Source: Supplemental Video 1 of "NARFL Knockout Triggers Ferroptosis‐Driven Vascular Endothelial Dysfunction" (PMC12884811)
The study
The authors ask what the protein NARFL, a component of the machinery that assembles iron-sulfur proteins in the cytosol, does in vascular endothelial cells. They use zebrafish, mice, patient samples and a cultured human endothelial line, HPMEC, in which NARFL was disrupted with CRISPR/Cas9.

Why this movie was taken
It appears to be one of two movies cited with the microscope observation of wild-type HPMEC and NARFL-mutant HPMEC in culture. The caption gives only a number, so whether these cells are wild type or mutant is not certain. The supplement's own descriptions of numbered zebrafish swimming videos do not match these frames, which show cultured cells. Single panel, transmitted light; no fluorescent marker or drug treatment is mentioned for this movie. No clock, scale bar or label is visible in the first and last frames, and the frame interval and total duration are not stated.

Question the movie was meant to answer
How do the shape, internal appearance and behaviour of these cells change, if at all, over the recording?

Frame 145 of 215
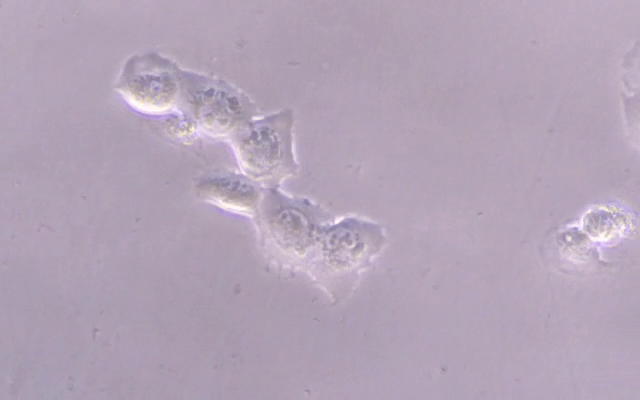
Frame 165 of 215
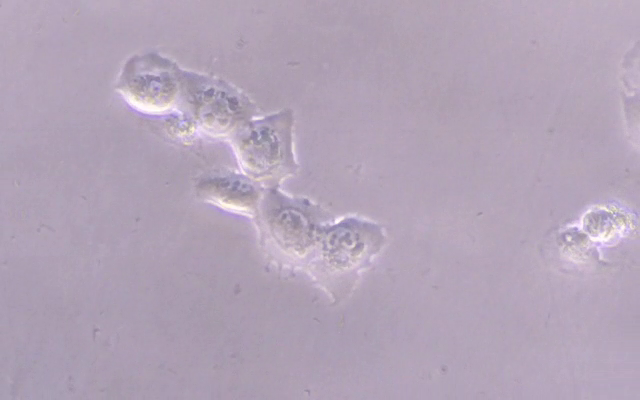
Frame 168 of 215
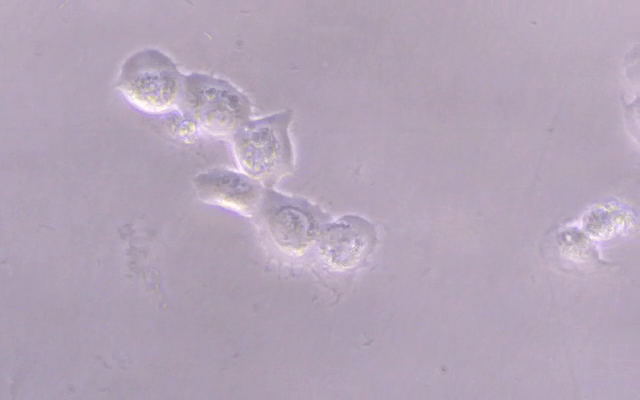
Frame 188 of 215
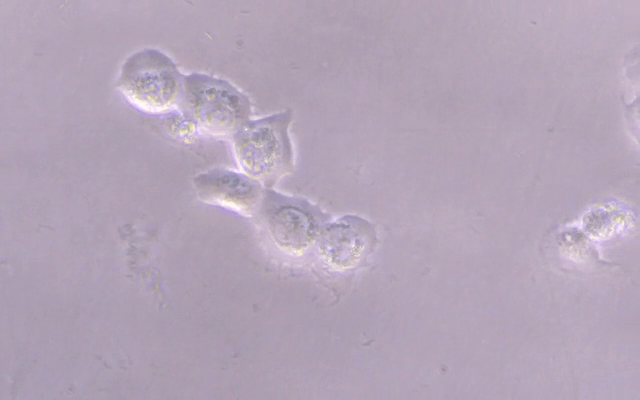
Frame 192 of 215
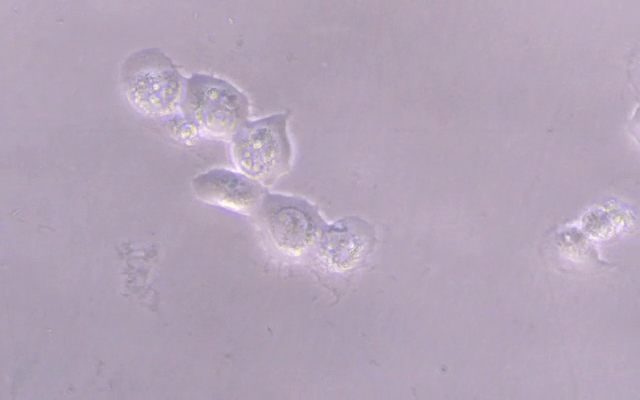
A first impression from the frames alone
Large round bodies accumulate mainly in the three upper cells, two of which border the dead-looking clump. Seen: discrete bright round bodies are prominent in the three upper cells at the time point starting by frame 168 and more so at frame 192. The outermost cell holds finer grains, while the spindle-shaped and middle cells show few large bodies in the same images. Known: endothelial cells can take up fluid by macropinocytosis, engulf dead neighbours, and form swollen lysosomes or lipid droplets under stress. Inference: this may be a local, neighbour-dependent response, for example to uptake of remains from the collapsed cell, rather than a uniform culture effect. The last upper cell is not clearly touching the clump and the outermost cell is also granular, so proximity alone does not explain everything.

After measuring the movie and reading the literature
Bright bodies show most in three cells
In the last two pictures of a chain of six untreated blood-vessel lining cells, bright round bodies stand out most in three of them, but the pattern does not follow closeness to a dead neighbour, and one movie cannot tell new bodies from old ones that became easier to see.

What cannot be tested comes first: there is no focus series, dye or tracer, and the file is nine stills of one chain, one image per time point. The cells are wild type, since Figure 3A prints the field under 'HPMEC' with a legend of daily photographs.

The observation is partly right. In images 8 and 9 (frames 168 on), bright yellow round bodies stand out in 3 of 3 upper cells: 8, 4, 7, then 7, 5, 8 spots. The spindle cell has 0 and 0, the middle cell 0 and 3, the outermost 3 and 5. The upper cells exceed spindle and middle cells at 9 of 9 settings. The outermost cell is raised too and sometimes equals B. Strong artificial spots are found in the spindle and middle cells (0.88 each), weak ones rarely; crowded cells are undercounted.

That bodies accumulated there is not established. Dark bodies were visible in upper and lower cells in image 1. My equal totals per cell are withdrawn because an injection test showed that the count saturates. A measure without counting shows dark signal falling in A, B and C from image 7 to 9 while yellow signal rises 1.5 to 2.5 times in 6 of 6 cells. The clump yellowed too. This suggests, but does not prove, that part of the change is optical. Bright signal also grew in C, so real growth remains possible.

The dead-neighbour reading is not supported. The spindle was nearer the dead cell than C in the images measured, yet gained 0 while C gained 7; the far outermost cell gained 4. Across six cells distance did not predict gain (rho -0.18, p 0.74), though six cells give little power. On the other side, the two closest cells are among those affected, and the clump's outline shrank 16-18%, so some loss of remains is compatible. In 1 of 1 mutant movie, 4 of 4 cells hold bodies, some before visible death.

I had proposed that retraction exposes the bodies. Measurement went against it: cells that kept more area gained more spots (rho +0.62, p 0.19), and halo brightness fell in A and C. I now claim only a change in look of pre-existing bodies plus unknown cell-to-cell differences, about 55%.

The nearest paper opened is a review of vacuolation in cultured cells, including spontaneous cases. The source paper reports granularity only for mutants. What is left is a minor caution: these six wild-type cells also become granular to differing degrees.

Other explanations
1. Uptake of remains of D, about 7%. Against: distance to clump against spot gain rho = -0.18, p = 0.74, 6 cells (low power). E was nearer than C (image 1: 35 against 59 px; image 9: 51 against 59) yet gained 0 while C gained 7; G at 174 px gained 4. Collapse came between images 1 and 2, brightening only from image 7. No engulfment is seen. For: A and B are closest (27 and 14 px), and clump footprint fell 16-18% from image 3 to 9 with a fixed partition (2879 to 2427; 2211 to 1813), though its textured core did not shrink steadily (678 to 728, range 616-823). An apparent 32% drop at image 7 was largely due to redrawn outlines. Some loss of remains is therefore compatible; where it went is untested.
2. Real new bodies or growth from culture-wide stress, about 20%. For: bright signal rises in C; counts undercount crowded cells. Against: dark signal falls at the same time.
3. Cell-to-cell difference independent of neighbours as the main cause (stage of dying, vacuole or lipid load), about 18%. Fits all data; six cells cannot test it.

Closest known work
Nearest: PMC5342458 (opened passages), a review: vacuolation of cultured animal cells arises spontaneously or after many agents and often accompanies death. Same: vacuole-like bodies in deteriorating cultured cells. Differs: no map of neighbours. Left as new: only an unequal look of bodies among six HPMEC in one chain.
PMC4859537 (opened passages): endothelial cells take up large cargo; its abstract cites clots and apoptotic debris. Makes rival 1 plausible; tested Listeria and beads.
PMC11947162 (opened passages): ferroptosis spreads through membrane contact. Neighbour-dependent, but induced, and read out as lipid peroxidation and lysis.
PMC7948989 and PMC6224225 (abstracts only): vacuoles in senescent cells, the second in HUVEC.

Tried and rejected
LoG counts: about 25% net recovery, dropped. Bright-plus-dark DoG totals: saturate, withdrawn. Retraction and thickening as cause: wrong sign or not shown, withdrawn. Distance to clump: no relation in 6 cells. Clump loss: slight outer loss, no steady core loss. Luminance against colour: weak, -0.28 to 0.39, so yellow spots are not simply bright peaks. Searches gave no matching case of dead-neighbour uptake in HPMEC.

